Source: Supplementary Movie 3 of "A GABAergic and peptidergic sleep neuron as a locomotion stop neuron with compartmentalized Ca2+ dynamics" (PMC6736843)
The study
RIS is a single GABAergic and peptidergic interneuron known for its role in developmentally timed sleep. The authors use optogenetics, mutants and calcium imaging to ask what it does in adult locomotion.

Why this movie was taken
To look at body wall muscle while RIS is activated with light. One physically immobilized worm (lite-1 background) expresses channelrhodopsin-2 in RIS and the red calcium sensor RCaMP1h in body wall muscles (brighter when calcium rises). It was raised with all-trans retinal (+ATR), which ChR2 needs to work. The strain also carries mCherry in the pharynx, which does not report calcium. Blue light is given for 20 s, with periods before and after. After a title card, part A is RCaMP fluorescence in a 'fire' lookup table; part B is the matching difference video: red = fluorescence increase, blue = decrease. The parts appear to follow one another. Acquired at 20 fps; the title card says 13x fast forward, the legend 5x. No scale is stated for the movie.

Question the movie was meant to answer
Does RIS photostimulation affect calcium in the body wall muscles, and if so, how, where and when?

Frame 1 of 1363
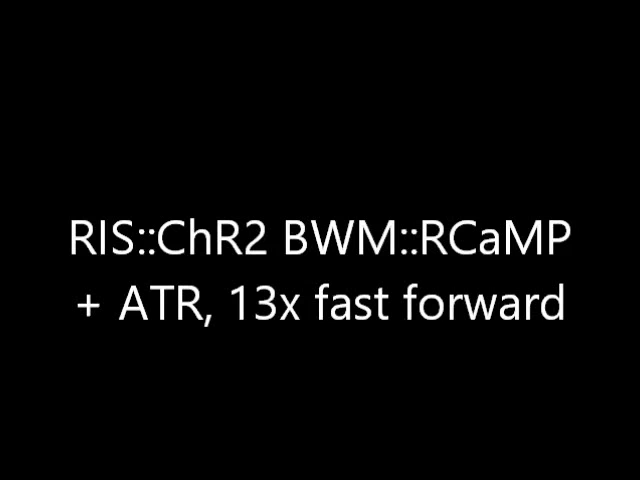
The system is a one-neuron-to-whole-body pathway. RIS is a single interneuron with its cell body in the head and its process in the nerve ring, and it releases GABA and neuropeptides, notably FLP-11 in other work. Body wall muscle cells lie in four longitudinal quadrants. Cholinergic motor neurons depolarize them, calcium enters mainly through voltage-gated channels and drives contraction, while GABAergic motor neurons relax the opposing side. RIS is not known to innervate most of these muscles directly, so any body-wide effect would probably pass through premotor and motor neurons, or through diffusing peptides.

The experiment depolarizes RIS through ChR2, which the retinal makes functional, and reads muscle calcium with RCaMP. The lite-1 background removes most of the worm's own blue-light response, and immobilization limits motion artefacts, though muscles can still be active. If RIS withdraws motor drive, RCaMP should dim during the light and perhaps recover afterwards; excitation would brighten it, and a local action would be confined to some muscles. The pharyngeal mCherry can serve as a calcium-independent landmark.

The physiological state is still unknown: this frame only names the strain and the +ATR condition, with no worm visible, so baseline muscle calcium has yet to be seen.

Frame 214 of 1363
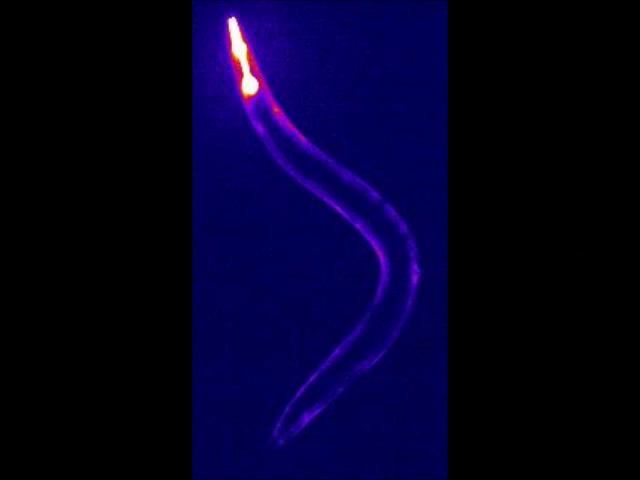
The body wall muscles hold an uneven, patterned level of calcium, consistent with a worm fixed in a locomotor posture with residual motor tone. RCaMP outlines the muscle along both sides of the body, and the stronger signal switches sides with the bends: it lies on the inner side of the shallow bend behind the pharynx, then on the opposite, again inner, side at midbody. This fits cholinergic excitation on the contracting side with GABAergic inhibition across from it. Shortened muscle also packs more sensor into the same area, so part of the asymmetry could be posture rather than calcium.

The saturated pharynx, both bulbs and isthmus, is mCherry, and its glow spills into the neighbouring head muscles, so their calcium cannot be judged here.

This is the first view of the worm. No light label is shown, so this is probably its state before stimulation. Any RIS effect must be read as later change from it, especially behind the pharynx, and one frame cannot tell steady tone from a moment in a rhythm.

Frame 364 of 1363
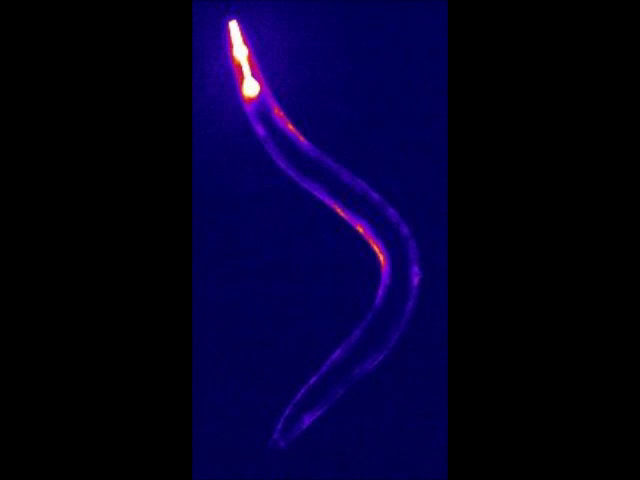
The motor circuit of this immobilized worm is running a rhythm. The inner midbody muscle fills with calcium and empties again five times and is rising for a sixth time now, once every 7 to 13 s if the 20 s light pulse sets the clock. Each swing changes its RCaMP signal roughly two- to threefold, and the peaks grow, most of all at the bend's apex. The muscle just behind the pharynx brightens more modestly in step with midbody. The stretch tailward of it, and the muscle just past the midbody apex, brighten in between, when midbody is dim. The tail brightens once, briefly.

The body hardly moves while these signals swing, so calcium entry explains them better than the sensor packing I raised earlier. Motor neurons probably excite one set of muscles while withdrawing drive from, or inhibiting, its neighbours across and along the body, as in crawling. Within the midbody strip the rise is nearly simultaneous, so this is alternation between zones more than a smooth travelling wave.

No light label is shown, so this is spontaneous activity. It changes what a RIS effect would look like: a rhythm has to be stopped, not merely a steady level lowered.

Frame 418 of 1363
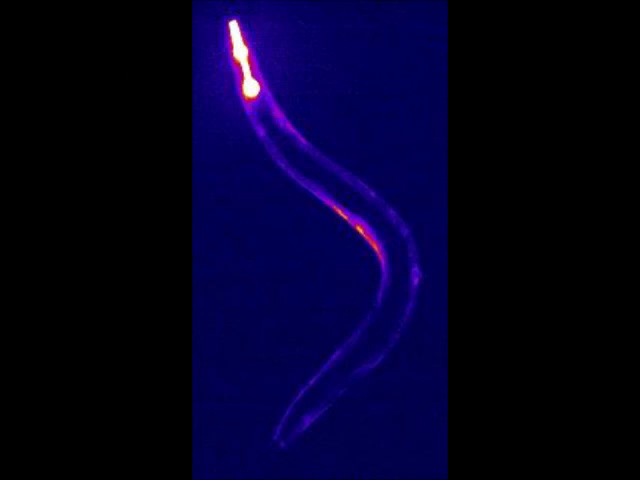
RIS stimulation stops the muscle rhythm and leaves the midbody holding its calcium. The light label is on for nearly the whole interval and is off again now. During those 20 s, time for about two of the earlier cycles, no muscle swings. The inner midbody drifts down by only about a tenth, whereas it had been rising and falling two- to threefold. The muscle behind the pharynx and the bend's apex decline smoothly, each by about a third. Blue light itself roughly triples the apparent RCaMP signal, probably by exciting the sensor and tissue, so brightness can only be compared within the light or across it.

Across it, before versus after, RCaMP has fallen by more than 40% behind the pharynx, at the midbody apex and just past it. The anterior level is now below anything it reached before the light. The headward part of the midbody strip is as bright as before or brighter. Muscle elsewhere has dimmed only about 10 to 20%, which sets a ceiling on bleaching.

RIS therefore probably suspends the circuit's alternation, through GABA or peptides acting on upstream neurons, rather than relaxing all muscle. Drive is withdrawn most clearly near the head and at the apex. Posture hardly shifts, so this is not simple lengthening. Without a no-retinal control, the light itself remains a possible cause.

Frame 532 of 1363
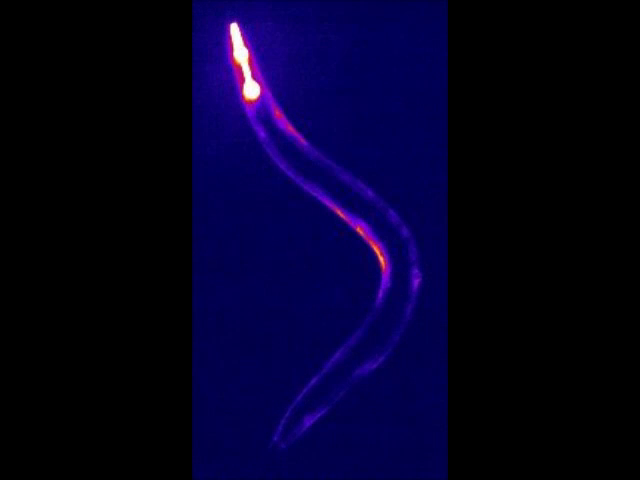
After the light, the motor circuit resumes its rhythm. The inner midbody muscle keeps the calcium it held under RIS for a few seconds and then loses it abruptly. It rebuilds to three further peaks and is high once more now, with a cycle of about 8 to 11 s, close to that before stimulation. The stretch behind the pharynx and just tailward of it brightens each time midbody empties, as does the muscle past the apex, fitting reciprocal excitation and inhibition by motor neurons.

One relation has changed. Before the light the muscle directly behind the pharynx rose with midbody; now it mostly rises against it, joining the stretch tailward of it. The circuit may have restarted with a different phase between head and midbody.

The anterior muscle also recovers its calcium slowly. Its first swings start from a level below any seen before stimulation, and it regains its former average only after roughly 35 s. That lasting drop goes beyond spontaneous fluctuation, and the recovery argues against bleaching. RIS thus seems to have two effects here: a halt of the rhythm that ends within seconds and an anterior loss of calcium that fades over several cycles.

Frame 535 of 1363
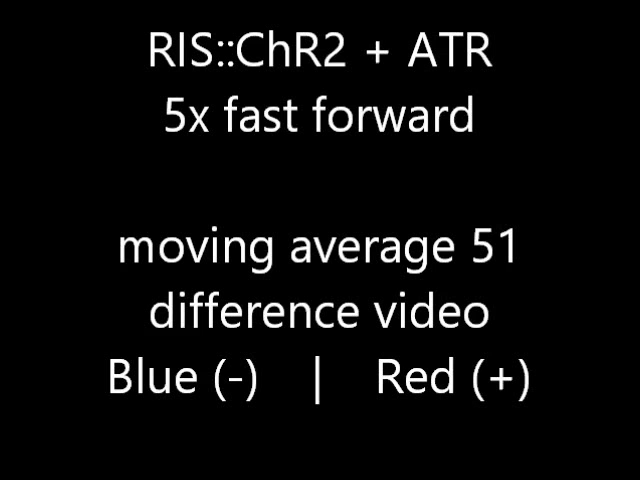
The muscles were last seen active, with RCaMP high in both the inner midbody muscle and the one behind the pharynx; no further physiology is visible here. The movie now moves to its difference version, probably of the same worm and trial, so it should not be counted as a second response.

A difference signal would ask whether muscle calcium is changing, rather than how much is present. If RIS inhibits motor drive, decreases should appear during the light and increases after release. If RIS instead holds the motor circuit in its current state, the muscles should show little change in either direction while keeping their calcium, something raw brightness alone shows poorly. Steady pharyngeal mCherry should largely cancel, perhaps exposing the head muscles.

The 51-frame average, about 2.5 s at 20 fps if unbinned, would blur fast onsets but keep the slow midbody cycles. Blue-light bleed-through could still mimic an increase at light-on and a decrease at light-off.

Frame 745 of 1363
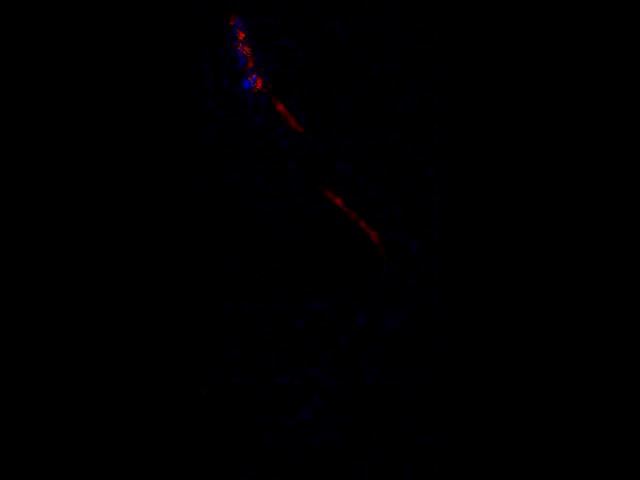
Two groups of body wall muscle are gaining calcium at the same time: a short stretch just behind the pharynx and a longer strip at midbody, running from ahead of the bend toward its apex. These are the inner-side muscles that rose together in the cycles before the light, so motor neurons are probably exciting both spontaneously. The light-on label used in the raw recording is absent, so RIS is not being stimulated here.

Neither strip has a matching decrease beside it, so the muscles are brightening in place rather than shifting. No comparable loss appears on the opposite sides, so reciprocal inhibition is not evident at this moment; those muscles may already be near their floor.

The pharynx did not cancel as I had expected: its gains and losses lie side by side, as slight head or pharyngeal movement would produce, so the neighbouring head muscles remain unreadable. This active state is what any RIS effect must be measured against.

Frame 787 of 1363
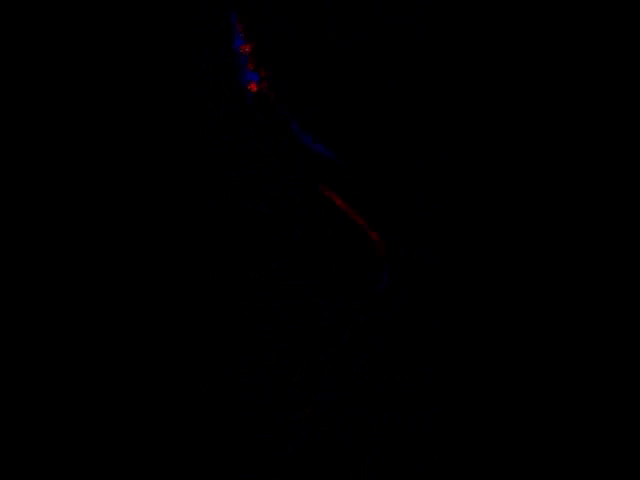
The motor circuit is redistributing excitation along the body, not simply switching muscles on or off. The muscles just behind the pharynx and along inner midbody stop gaining calcium, then both lose it. As they fall, the stretches directly tailward of each, between pharynx and midbody and past the midbody apex, gain calcium. The pattern then partly reverses: midbody rises again while both tailward stretches fall, and the muscle behind the pharynx barely recovers.

This is the alternation of the raw recording seen as change: each zone empties while its tailward neighbour fills. It resembles a fragment of the head-to-tail wave of forward crawling, probably carried by cholinergic motor neurons and proprioceptive coupling, though it retreats at midbody instead of travelling on. Sliding of the body is less likely, because the losses precede the gains.

No light label is shown, so this is spontaneous. Calcium loss alone therefore cannot be the signature of RIS; a halt in this alternation would be more telling.

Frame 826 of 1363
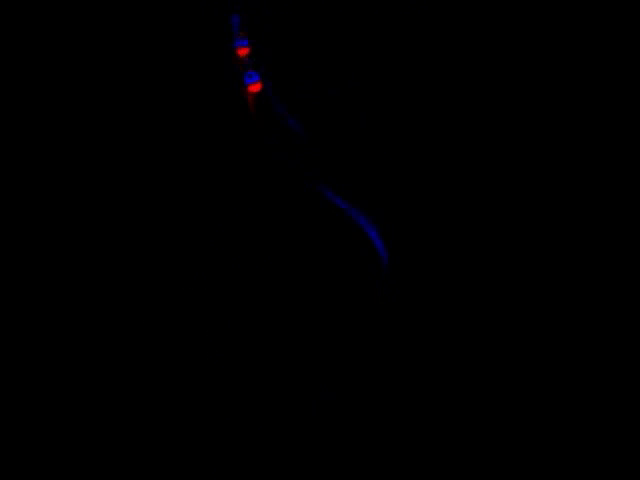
The motor circuit finishes returning drive to its original zones, then withdraws it more gently. The muscle behind the pharynx now recovers strongly, joining midbody in a brisk calcium rise while both tailward neighbours lose calcium. These gains weaken and stop, then midbody calcium falls first at the bend's apex and progressively further headward along the strip. The anterior muscle follows with a fainter loss.

No tailward stretch gains calcium this time, so excitation is fading rather than being handed on. The tail-to-head order could mean that distal motor neurons fall silent first, or reflect a backward-type pattern, but one fade cannot decide. Because the loss signal is weaker than the preceding gain, midbody probably still holds much of its calcium.

Both pharyngeal bulbs gain signal at their rear and lose it in front, indicating slight tailward displacement, either from head-muscle contraction or from the slow tailward drift of the head in the raw recording. No light label is shown, so even this near-synchronous loss in both zones does not require RIS.

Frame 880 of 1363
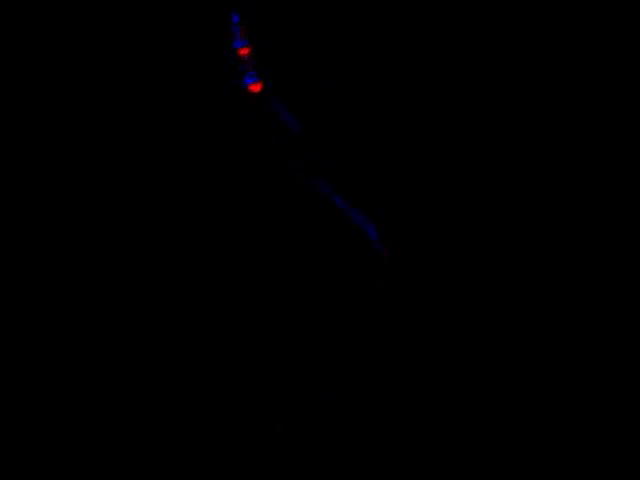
The motor circuit runs through another full exchange of excitation between neighbouring muscle zones. The fade I took last time as drive simply dying away was the start of a handover: calcium loss deepens behind the pharynx and along inner midbody, while the stretch between them and the one just past the midbody apex gain calcium. The exchange then reverses briskly, with both original zones rising together and both tailward stretches falling.

The intermediate stretch appears to lie partly across the body from the headward end of the midbody strip. Its opposite changes therefore also fit reciprocal excitation and inhibition between dorsal and ventral sides, not only a tailward shift.

The recovery weakens from the head end first, lasting longest near the midbody apex, and now gives way to faint loss in both zones. This order is opposite to the previous fade, so a consistent backward-type pattern is unlikely. No light label is shown, so this repeated alternation is spontaneous rhythmic output, one exchange taking roughly 10 to 12 s, and whether the new loss becomes another handover or a halt is undecided.

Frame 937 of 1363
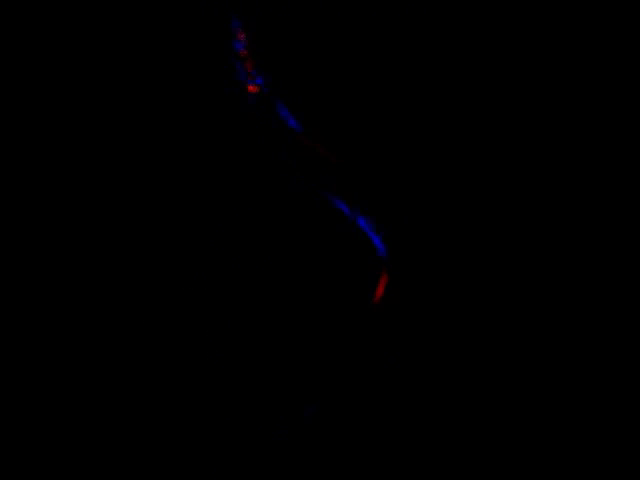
The motor circuit withdraws drive, restores it, then withdraws it again, and only the second withdrawal becomes a clear handover. Calcium loss first deepens behind the pharynx and along inner midbody with hardly any gain tailward of either, so the undecided fade from my last note was neither a full handover nor a halt. Both zones then regain calcium together and lose it again. This time the stretch just tailward of the anterior muscle and the muscle past the midbody apex begin to gain together. The first stays faint and wanes within about 2 s, while the second gains strongly and outlasts it.

Because the two start together, this is better read as shared alternation between zones than as a wave passing down the body. The two original zones also switch nearly together, suggesting a common rhythmic drive from motor neurons.

The opposed pharyngeal edges persist through both rises and falls, weakening my suggestion that head-muscle contraction causes them and favouring slow drift of the head. With no light label, this is still unstimulated activity.

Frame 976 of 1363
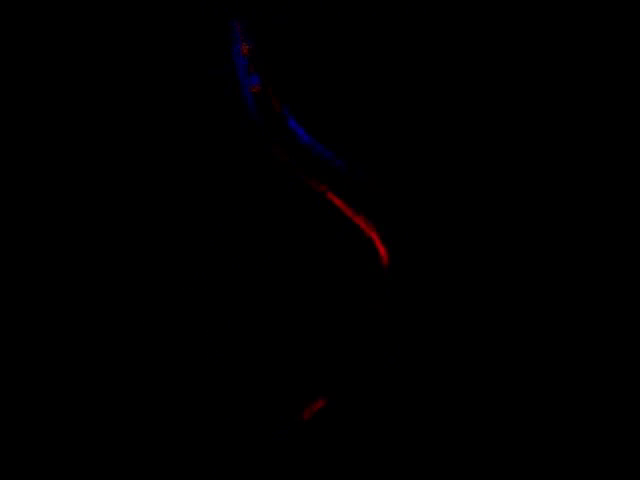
The motor circuit now runs a complete cycle that looks much more like a travelling wave. Along the anterior inner side, calcium gain starts as a thin strip at the rear of the pharynx, moves into the muscle behind it, then passes into the intermediate stretch; loss follows the same path. The midbody strip gains strongly, reverses to loss and is gaining again, largely opposite to the intermediate stretch across the body. Sequential motor-neuron excitation with dorsal-ventral alternation, as in forward crawling, probably explains both. The muscle past the midbody apex loses and regains calcium opposite to midbody, and a small tail patch brightens late, so the rhythm may reach farther back than before.

My claim that the two original zones switch nearly together fails here: midbody starts gaining while the anterior muscle still loses.

At the latest midbody onset, muscle across from the anterior gain loses a little calcium beside the pharynx, a weak hint of head alternation given the mCherry glare. No light label is shown, and no halt: RIS is not yet being stimulated.

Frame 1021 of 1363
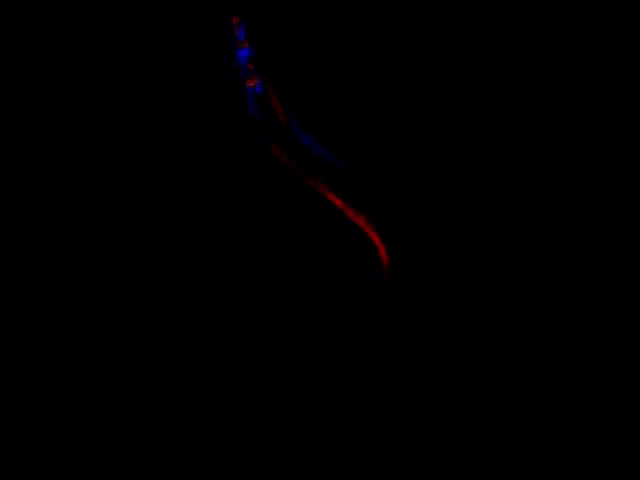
The motor circuit completes another full cycle and is back near its starting phase, so the travelling pattern I described last time repeats. Along the anterior inner side, calcium gain moves from just behind the pharynx tailward, turns to loss, and then the intermediate stretch gains from its headward end. Midbody gains strongly, then loses calcium while the intermediate stretch and the muscle past the apex gain; now both relations have reversed. This is best explained by motor neurons passing excitation tailward while alternating the two sides, as in forward crawling. The tail takes little part.

Muscle beside the pharynx again loses a little calcium as midbody and the anterior inner side begin to gain, in keeping with head alternation. The pharyngeal edge pattern also weakens and partly reverses now, making rhythmic head movement plausible again.

The rhythm has quickened: the last midbody cycles took about 8 s, against 10 to 12 s at first. No light label has appeared, so this is the unstimulated state, in full swing, that any RIS effect must interrupt.

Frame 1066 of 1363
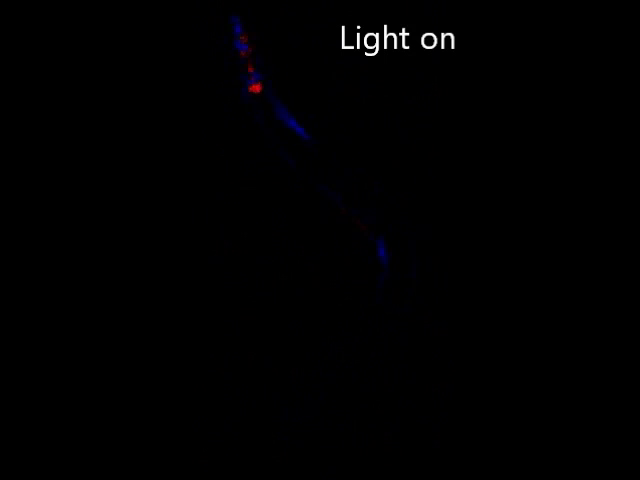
RIS stimulation stops the motor circuit's exchange of excitation while it is under way. Just before the light, the muscle behind the pharynx and inner midbody complete another brisk gain while the muscle past the apex loses calcium. The light label then comes on, and within about 3 s of light onset the anterior gain has turned to loss and the midbody gain has shrunk to almost nothing. That gain ran for about its usual time; what is missing is the reversal that should follow. No tailward stretch gains calcium, unlike the earlier handovers.

The anterior muscle keeps losing calcium, as does the midbody apex, but most of midbody neither gains nor loses, so it is probably holding the calcium it had just acquired. Blue light roughly triples RCaMP brightness in the raw recording, so real swings would look larger here, not smaller, and the persisting losses are exaggerated. This fits RIS suppressing propagation, with relaxation strongest near the head, rather than relaxing all muscle.

A faint loss outlining the whole body appears only briefly and includes the calcium-independent pharynx, so it probably reflects the first decay of light-excited signal. The anterior loss matches the raw recording, though a longer pause must rule out an ordinary fade.

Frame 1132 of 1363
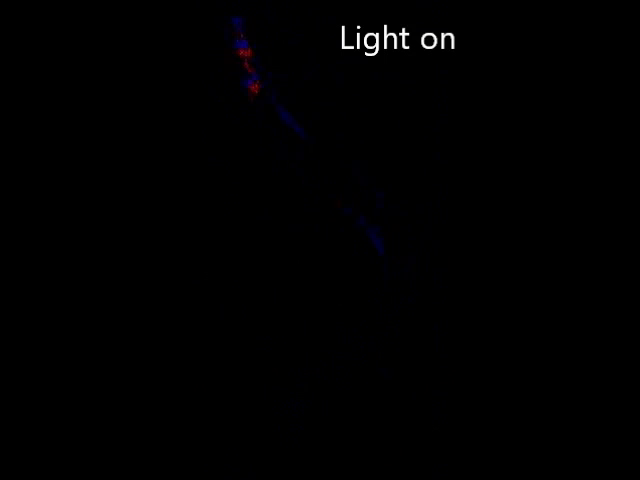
RIS activation is now holding the motor circuit out of its cycle. Throughout this lit interval, which brings the pause to about two pre-light cycles, no muscle gains calcium strongly and no excitation passes to the intermediate stretch or past the midbody apex. This makes the ordinary fade I left open much less likely.

Instead, the muscle behind the pharynx and the inner midbody near its apex lose calcium slowly, more weakly than in the earlier swings even though blue light enlarges every change. The anterior loss comes in bouts about 7 s apart, with a trace of gain in the first lull. That is close to the former cycle length, so a weak rhythm may persist upstream. The midbody loss moves headward from the apex as it wanes there. My view that most of midbody simply holds its calcium thus needs softening: it retains a pattern that slowly runs down. The pharyngeal edges barely change, so head movement seems quiet too.

Probably RIS, through GABA or peptides on upstream neurons, stops phasic drive while some residual tone remains, since abrupt silencing of all drive should produce a steeper drop. Sensor bleaching may add to this loss, but the quiet muscles dimmed only about a tenth under the light in the raw recording, and bleaching cannot explain the absent handovers.

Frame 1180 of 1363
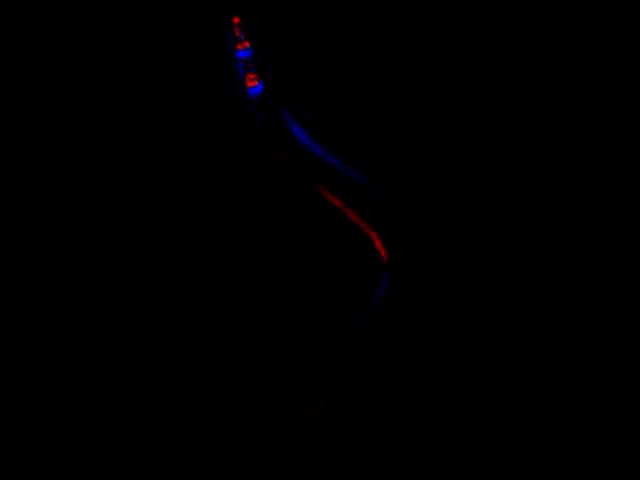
Release from RIS activation restarts the motor circuit promptly, and the pattern held during the light is now handed on. As the label goes off, loss spreads over the background and the mCherry pharynx, so that step is blue-excited signal switching off. The anterior muscle gains calcium slightly and the midbody apex rather more. About 3 s after light-off inner midbody begins to lose calcium strongly, while the anterior inner side through the intermediate stretch and the muscle past the apex gain; a tail patch follows. These relations now reverse, as in the cycles before the light.

The large midbody loss therefore comes only after RIS stimulation, as big as in a full pre-light cycle, which means this muscle had kept substantial calcium throughout. RIS probably arrests the rhythm's progression while leaving tone. The restart also has a new phase: the muscle behind the pharynx now gains as midbody loses, together with a longer anterior stretch, whereas before the light it usually rose with midbody. Opposed pharyngeal edges strengthen and then flip, suggesting that head movement resumes too.

The quick restart favours a rapidly reversible brake on upstream neurons, probably involving GABA or short-lived peptide action; without a no-retinal control, light itself remains a possible contributor.

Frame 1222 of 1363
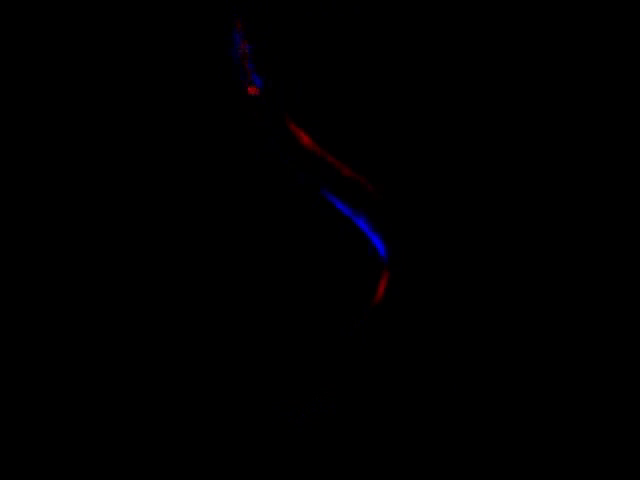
The motor circuit, now free of RIS activation, completes the swing that was starting and reverses again, so the restart is a sustained rhythm rather than a single rebound. Inner midbody gains calcium strongly while the anterior side across from it stops losing. The gain then weakens from the headward end and lingers near the apex. After a brief standstill, midbody turns sharply to loss while the anterior-to-intermediate side and the muscle past the apex gain. The anterior gain extends tailward, and a faint headward extension of the midbody loss fades first.

This order fits motor neurons again passing excitation tailward while alternating sides. The standstill resolves quickly into a handover, unlike the lengthy arrest under light, so a turning point can be told from a RIS-held state. The collapse, rebuilding and second fade match the raw recording, supporting my view that both show one trial.

Opposed pharyngeal edges build during the midbody gain and weaken after its reversal, suggesting coupled head movement. RIS leaves no obvious lasting suppression of the rhythm, although in the raw recording the anterior calcium level was still below its earlier average at this stage.

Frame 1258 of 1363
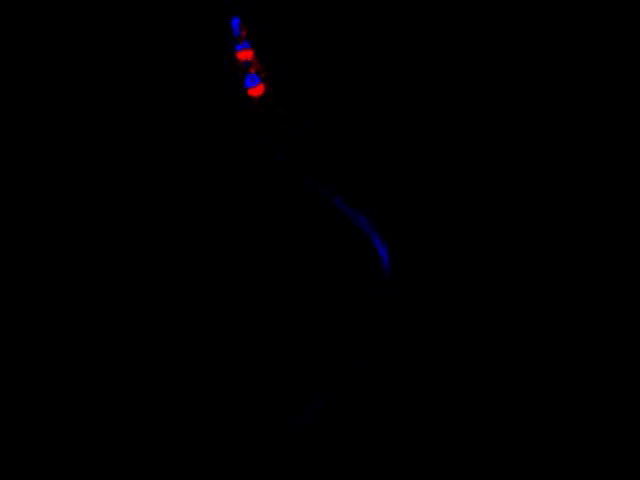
The motor circuit completes another exchange after RIS release, then begins to withdraw drive from midbody. The anterior-to-intermediate side turns to loss as inner midbody starts to gain calcium, faintly and then strongly. The muscle past the apex follows with loss, and a tail patch gains faintly. The intermediate loss then fades while a remnant persists behind the pharynx. Midbody's gain wanes and gives way to a weaker loss, strongest near the apex. This renewed alternation is best explained by motor neurons exciting one side while withdrawing drive from the other, and it fits the continued cycling in the raw recording.

No neighbouring muscle gains during the new loss, so it is undecided whether a handover will follow. A weak, apex-centred loss in an unlit worm resembles the slow loss under RIS activation, so only prolonged absence of handovers distinguishes that state.

The pharyngeal edges flip twice: once as midbody loss ends, and back again partway through midbody's gain, staying so into its loss. The same sequence occurred in the previous cycle, so head movement is tied to the midbody rhythm at an offset rather than in step with it.

